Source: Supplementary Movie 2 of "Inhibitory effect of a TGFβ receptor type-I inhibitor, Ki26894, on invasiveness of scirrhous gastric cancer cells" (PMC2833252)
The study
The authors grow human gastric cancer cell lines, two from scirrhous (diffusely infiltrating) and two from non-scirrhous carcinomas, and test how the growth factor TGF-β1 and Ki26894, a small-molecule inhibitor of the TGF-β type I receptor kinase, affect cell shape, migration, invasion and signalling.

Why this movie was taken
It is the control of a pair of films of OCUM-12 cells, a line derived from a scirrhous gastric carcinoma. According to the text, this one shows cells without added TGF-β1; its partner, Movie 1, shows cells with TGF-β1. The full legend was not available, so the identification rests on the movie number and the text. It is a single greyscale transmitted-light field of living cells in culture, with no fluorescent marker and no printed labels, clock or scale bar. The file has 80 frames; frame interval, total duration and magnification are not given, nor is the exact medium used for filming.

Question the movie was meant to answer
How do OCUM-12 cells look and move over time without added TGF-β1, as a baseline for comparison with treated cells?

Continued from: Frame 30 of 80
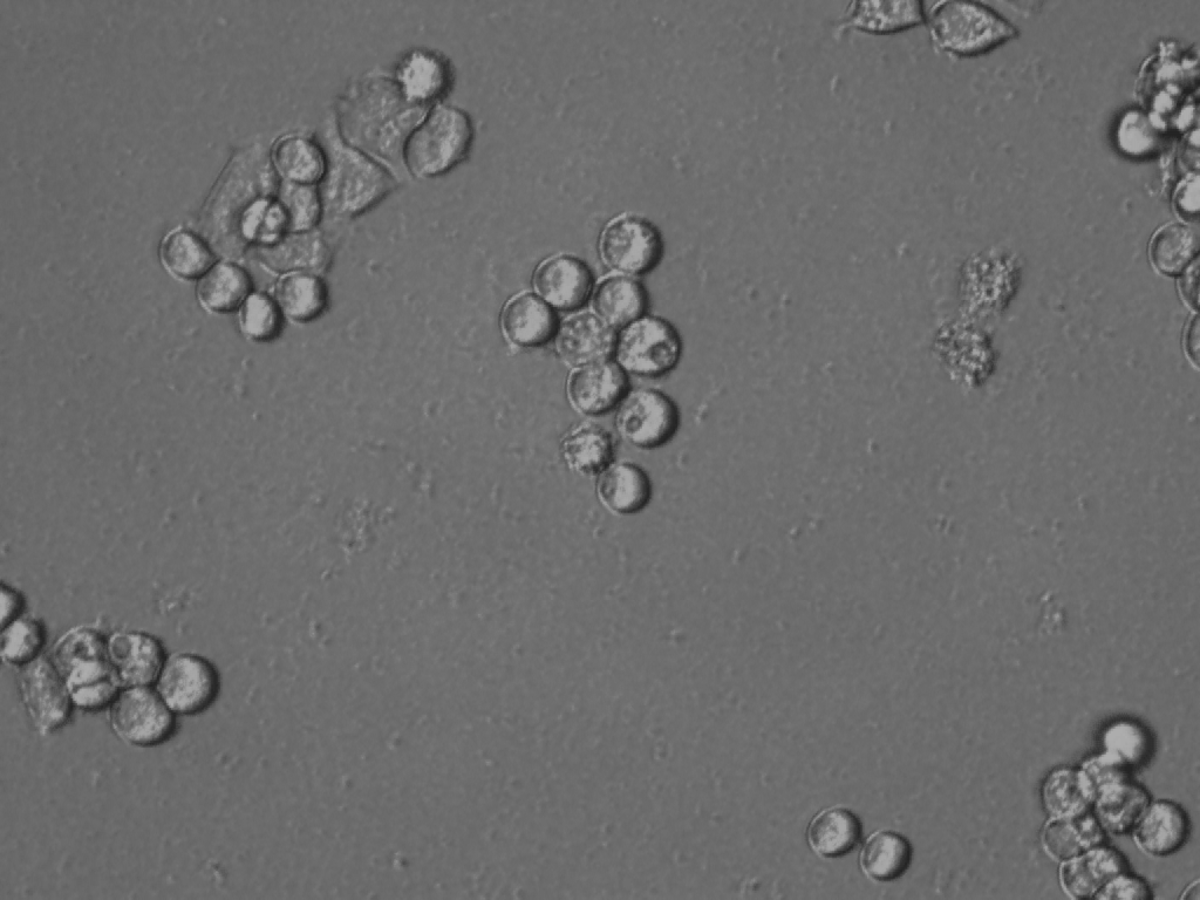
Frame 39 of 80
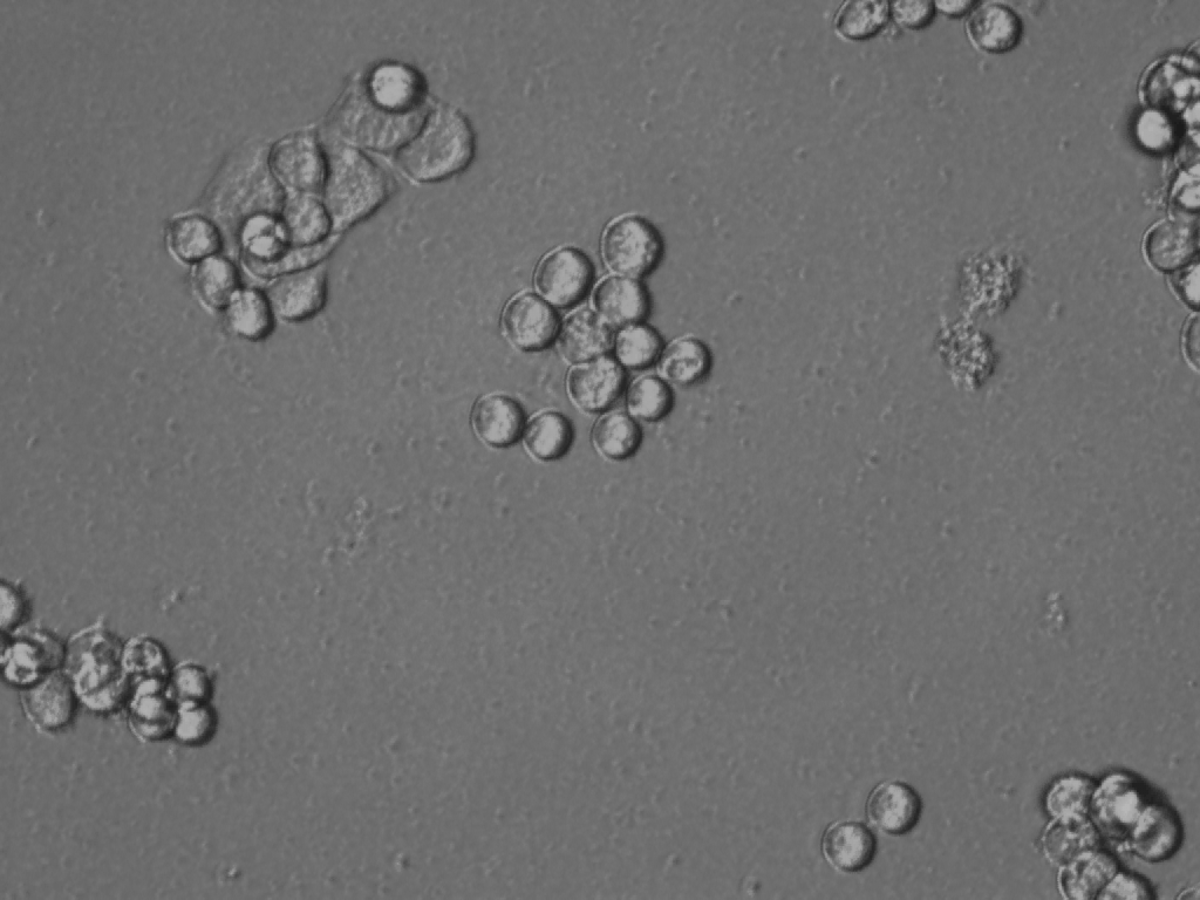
Divisions come in a burst across the field without added TGF-β1, and the offspring stay. Two cells on the eight-cell cluster's edge divide within about a frame of each other, and all four daughters remain, making a ten-cell group. Both mothers carried a ring-like inclusion, perhaps a vacuole. The larger ring passes to one daughter only, and a smaller one appears in a single daughter of the other pair, so the inclusion is inherited unequally. In the lower left group, two neighbouring round cells also divide two frames apart and leave four small cells packed together. The two tapered cells at the top edge first draw in their points and round up over about two frames, then each appears to be replaced by two smaller cells. Spread and round cells alike therefore enter mitosis, and the clustering in time may reflect shared ancestry, plating time or chance.

The trailing pair swings around the central cluster's lower side and ends separated by a narrow gap, sisters still touching. Its contact with the cluster was transient, whereas sister contact persists.

In the island, the rough-surfaced cell at the upper end smooths and moves over its flat neighbour, favouring reversible blebbing over early death. A central flat cell narrows into a curved band, probably squeezed by its neighbours or contracting itself.

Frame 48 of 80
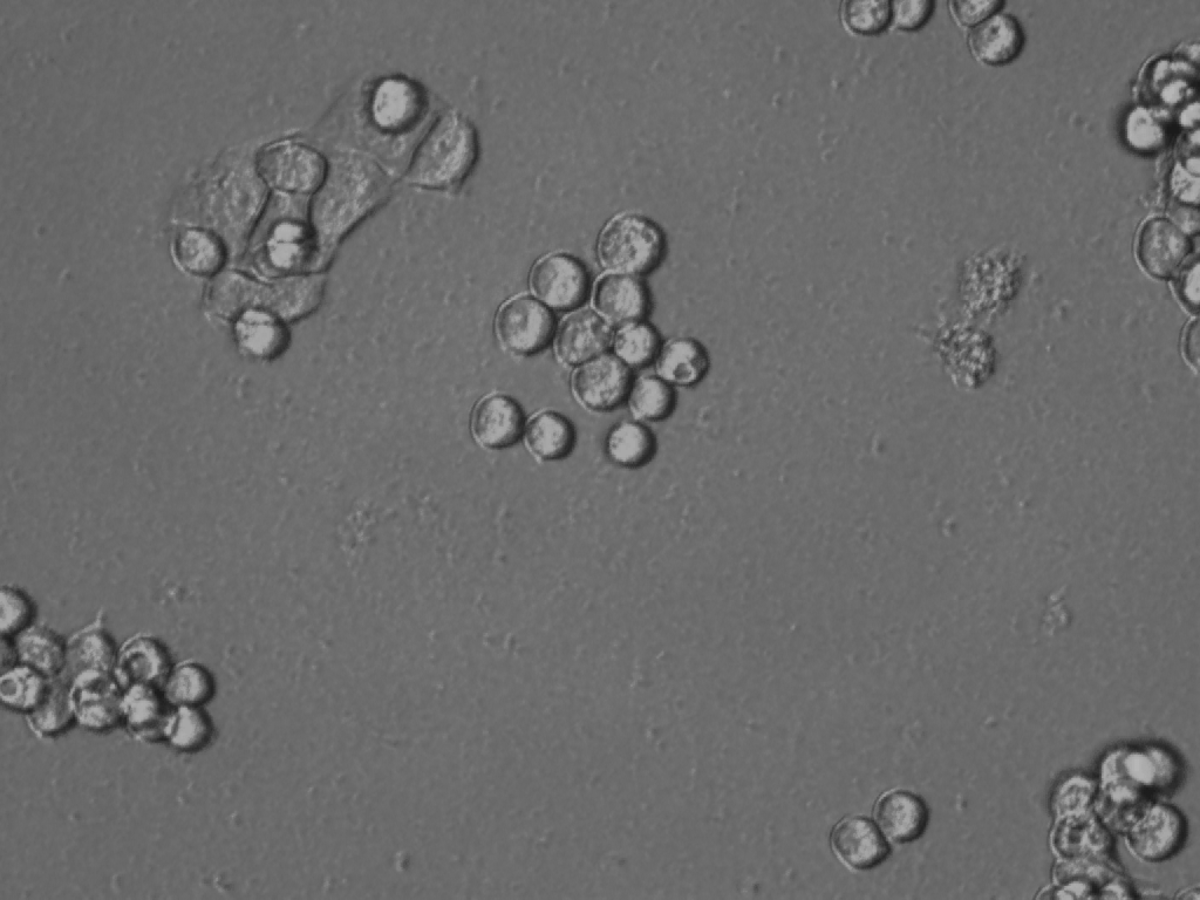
Without added TGF-β1, several island cells now spread while staying with their neighbours. Over a few frames a small round cell in the centre flattens, becomes angular, then forms a concave-sided column between the oval cell above and the band below. Such sides suggest actomyosin tension between fixed attachments, though squeezing by neighbours could contribute. A round cell on the lower edge also flattens, forming a near-continuous sheet with the flat cell beside it; their border is not resolved. At the island's upper end, one cell thins late in the interval and its border with its neighbour straightens again, so that tension appears to be adjustable.

The bright central cell looks two-lobed, but overlap or furrowing could explain this, and no division is certain.

In the ten-cell cluster, the lowest small cell shifts outward, leaving its larger neighbour and keeping at most marginal contact with its probable sister. My claim that sister contact persists therefore may not hold for every pair, although the trailing and isolated pairs stay together.

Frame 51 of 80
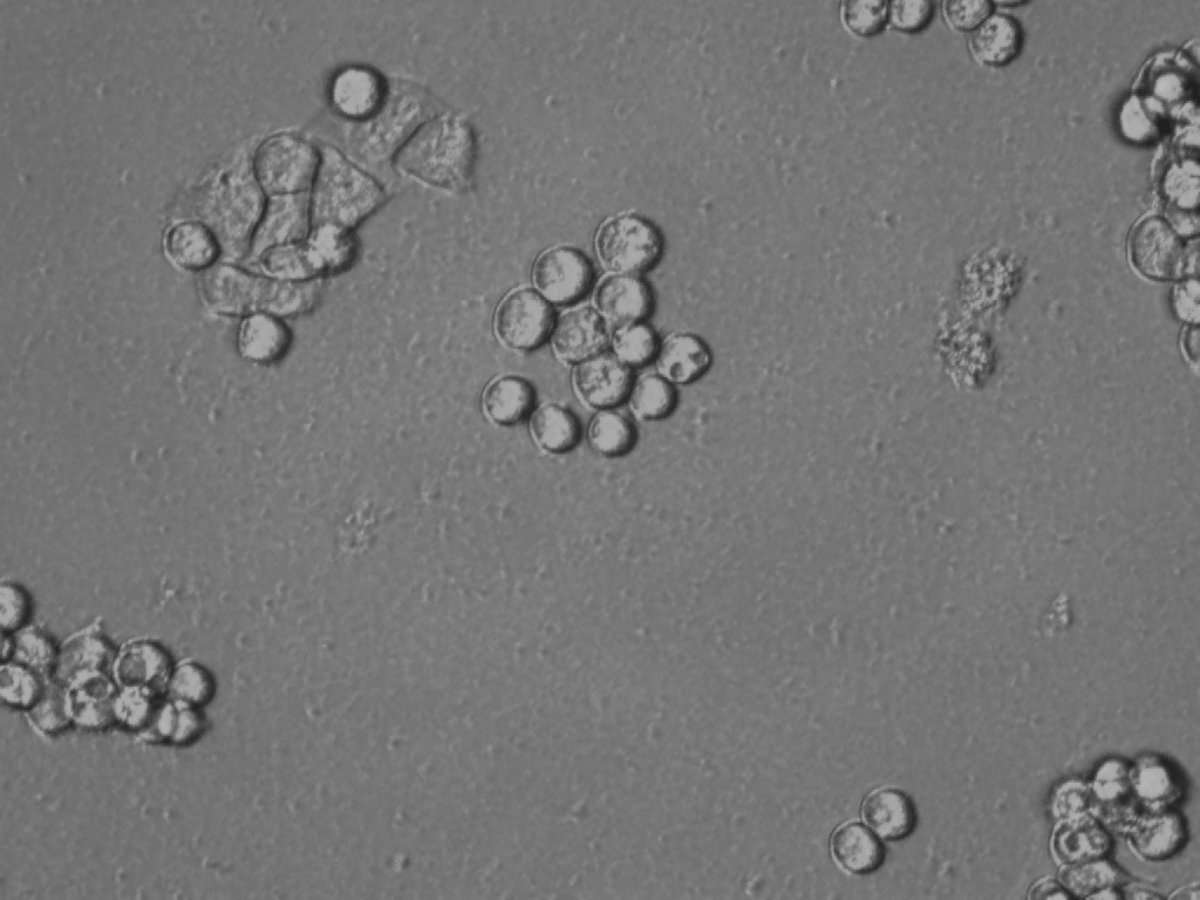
Without added TGF-β1, rounded OCUM-12 cells move over spread ones, while the flat cells hold their places. The bright central cell of the island becomes rough-surfaced and slides to the outer edge within about two frames, uncovering a lens-shaped cell beneath it. That makes overlap the better reading of its two-lobed look, though a division is not excluded. Its roughness fits blebbing, and it probably grips its neighbours weakly. The round cell at the upper end also shifts outward across a flat neighbour, as the cell beside it thins into an angular sheet with a spiky margin, probably by protrusion and new adhesion.

Beneath the ten-cell cluster, the small cell that had moved out returns to touch or nearly touch its larger neighbour, while the trailing pair pivots to within a narrow gap of it. Its departure was therefore a brief excursion rather than scattering. In the lower left group, an edge cell now looks split in two, but overlap could explain this.

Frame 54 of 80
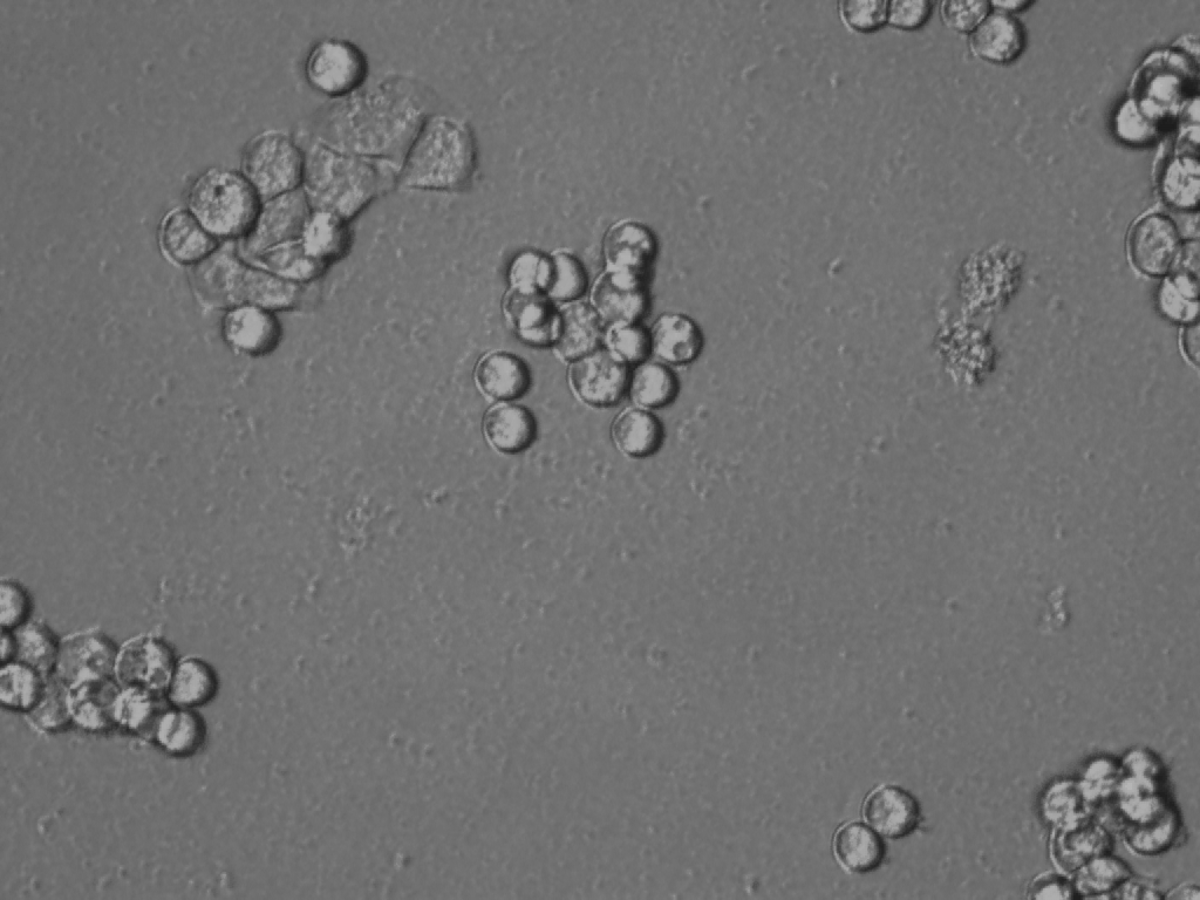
Without added TGF-β1, the ten-cell cluster goes through a burst of division: three of its large outer cells divide in quick succession, making about thirteen. The left-hand cell shows an overlapping, double outline that resolves into two bodies, the top cell is then replaced by two smaller ones, and its upper-left neighbour follows a frame later. The overlapping daughters suggest cleavage tilted out of the substrate plane, possible when a cell is held mainly by its neighbours. The near-synchrony may reflect shared ancestry or timing of plating, but chance is possible. All the daughters stay.

In the island, the broad flat cell on the outer left side rounds up within one frame into a large sphere, probably entering mitosis. Its neighbours change shape, as expected if it released tension or substrate, while the flat cell at the upper end spreads. The round cell there moves to that sheet's faint margin, at most barely touching it.

The trailing pair pivots away from the cluster, sisters still touching.

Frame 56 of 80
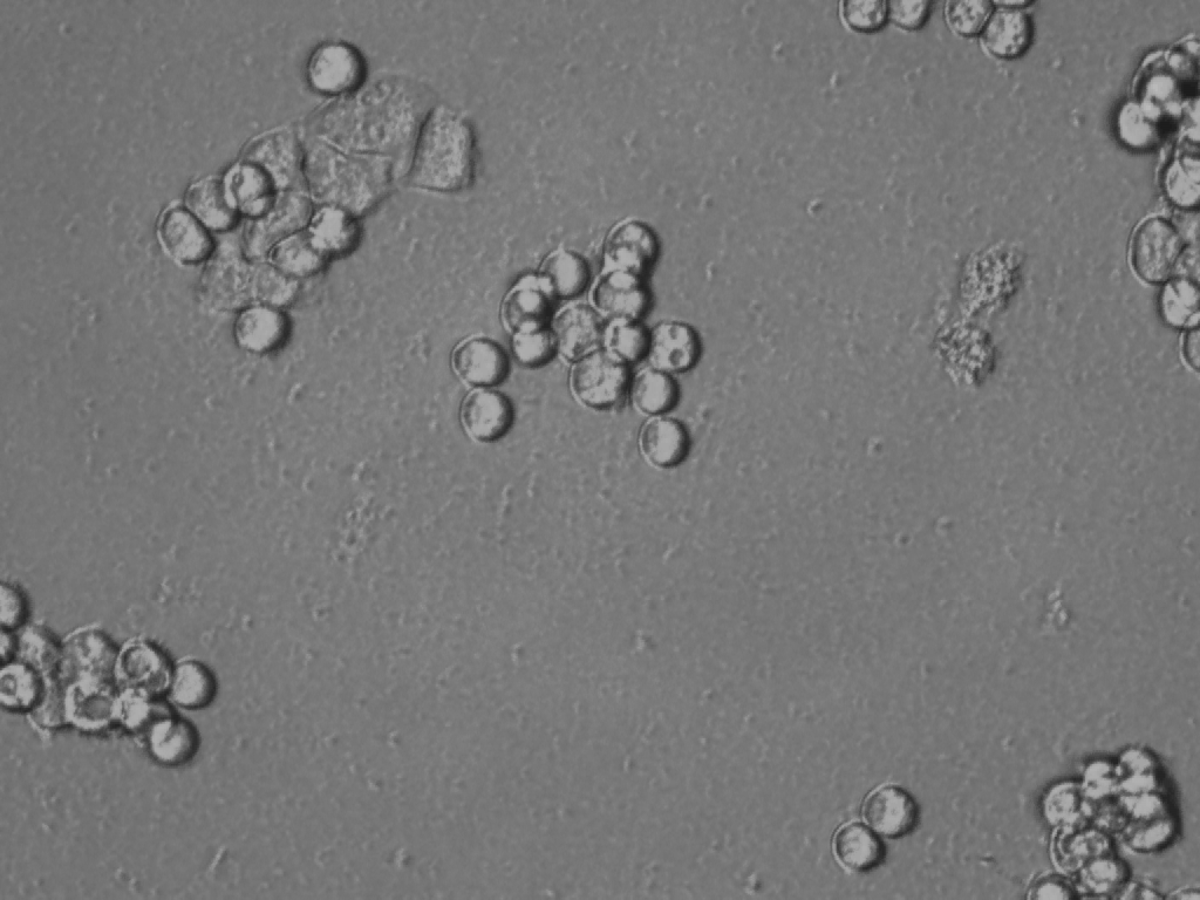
The large sphere on the island's outer left side was indeed mitotic: one frame later two smaller cells replace it, another division without added TGF-β1. By the next frame the sisters differ. One is flatter and granular between its neighbours, while the other stays round and refractile, overlapping a flat neighbour. Access to free substrate probably affects how fast each rebuilds adhesions. That neighbour thins and extends a pointed margin, perhaps using space freed by the rounding, and the leftmost cell lengthens into an oval.

In the central cluster, the new left-hand daughters separate along its edge: the lower slides outward while the upper overlaps the small cell above. Such stacking fits cells that hold one another more strongly than the substrate. The lowest cell slips around its neighbour but keeps contact. The trailing pair moves outward, sisters touching, yet its gap to the cluster narrows because the new daughter shifts toward it. No cell scatters.

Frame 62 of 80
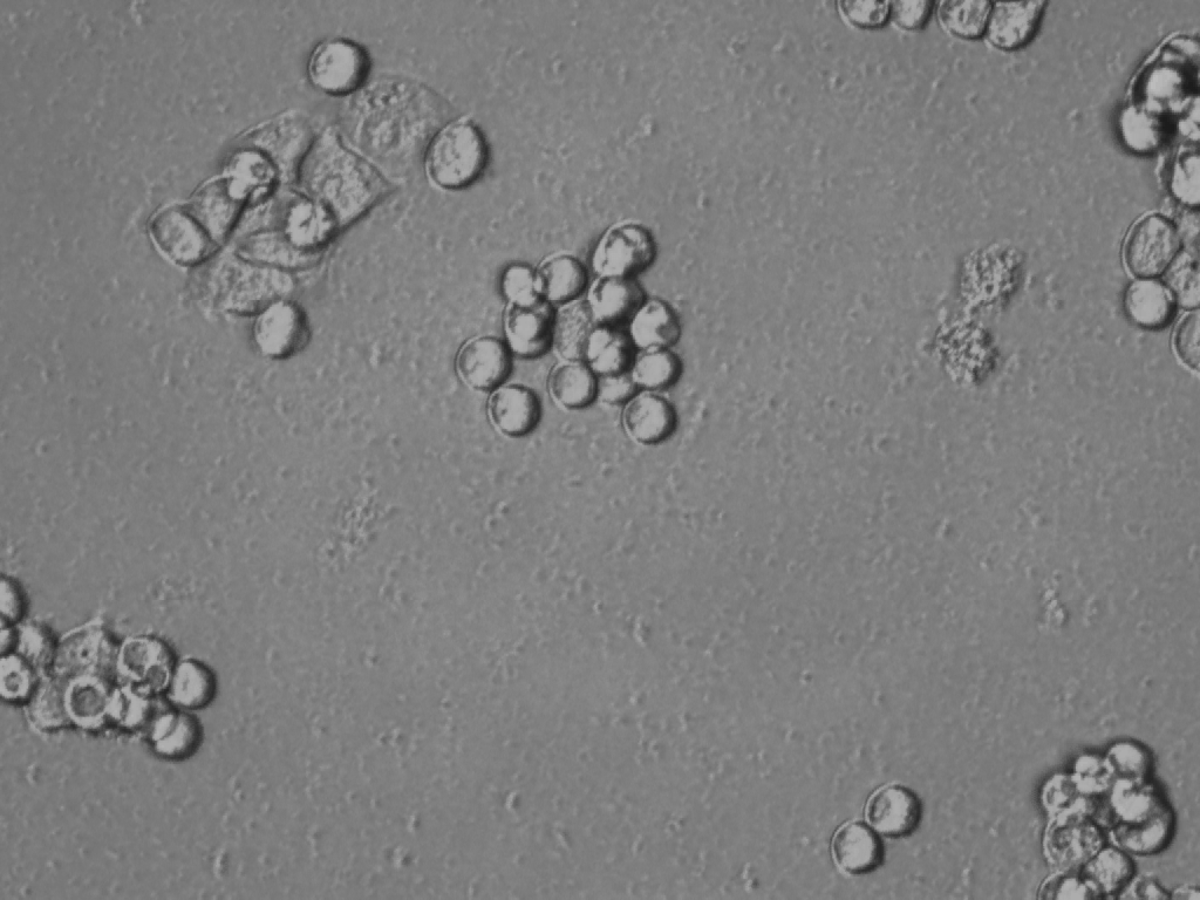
Without added TGF-β1, the central cluster still grows from within. Its large lower cell becomes notched and then two-lobed, and by this frame two smaller cells replace it. Both daughters stay, while the lowest outer cell moves inward and the left-hand cells overlap more. The cluster gains cells yet tightens, which favours pliable cell-cell adhesion over grip on the substrate. The trailing pair pivots with its sisters in contact, bringing one close to the cluster again.

In the island, the flat angular cell at the upper right draws in over about four frames, passing through a teardrop stage with its tip toward a flat neighbour, and becomes a smooth oval. Cortical contraction probably peels its adhesions away, perhaps before mitosis, though no division follows yet. That neighbour stays spread, its corner pointed toward the space left behind.

The rough-surfaced cell on the lower edge slides inward over flat cells in about one frame, exposing a thin, lens-shaped neighbour. The round cell at the upper end blebs for one frame, then smooths.

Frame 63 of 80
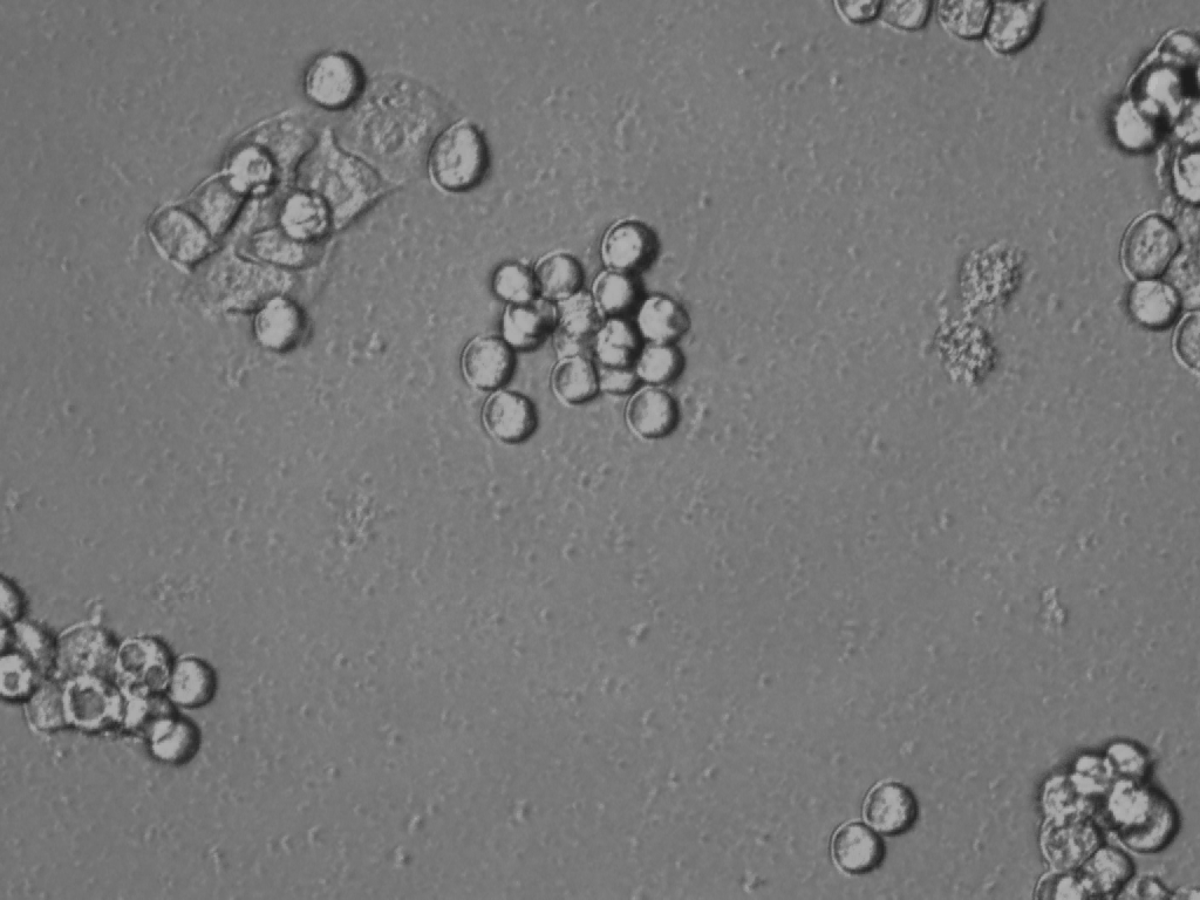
Without added TGF-β1, the granular cell in the middle of the central cluster changes from an elongated oval to a two-part body with a waist within one frame. This could be a contractile ring beginning to cut it, as the cell is about the size of neighbours that have already divided, but contraction or squeezing by the cells around it could produce the same outline, and no chromosomes are resolved. Its neighbours slide apart slightly without separating: the upper-left cells overlap less, and the topmost cell becomes rounder, as expected of pliable contacts. The trailing sisters pivot slightly, still touching.

In the island, the flat angular cell beside the rough-surfaced one appears to be contracting while still anchored at its corners. Its upper edges become more concave and its upper tip sharpens, but its corner toward the oval cell stays in place. This shape is expected when actomyosin tension pulls in the free margin between surviving adhesions, and it may be an early step toward the retraction seen in the oval cell. That cell remains single and smooth, so whether it rounded for mitosis is still open.

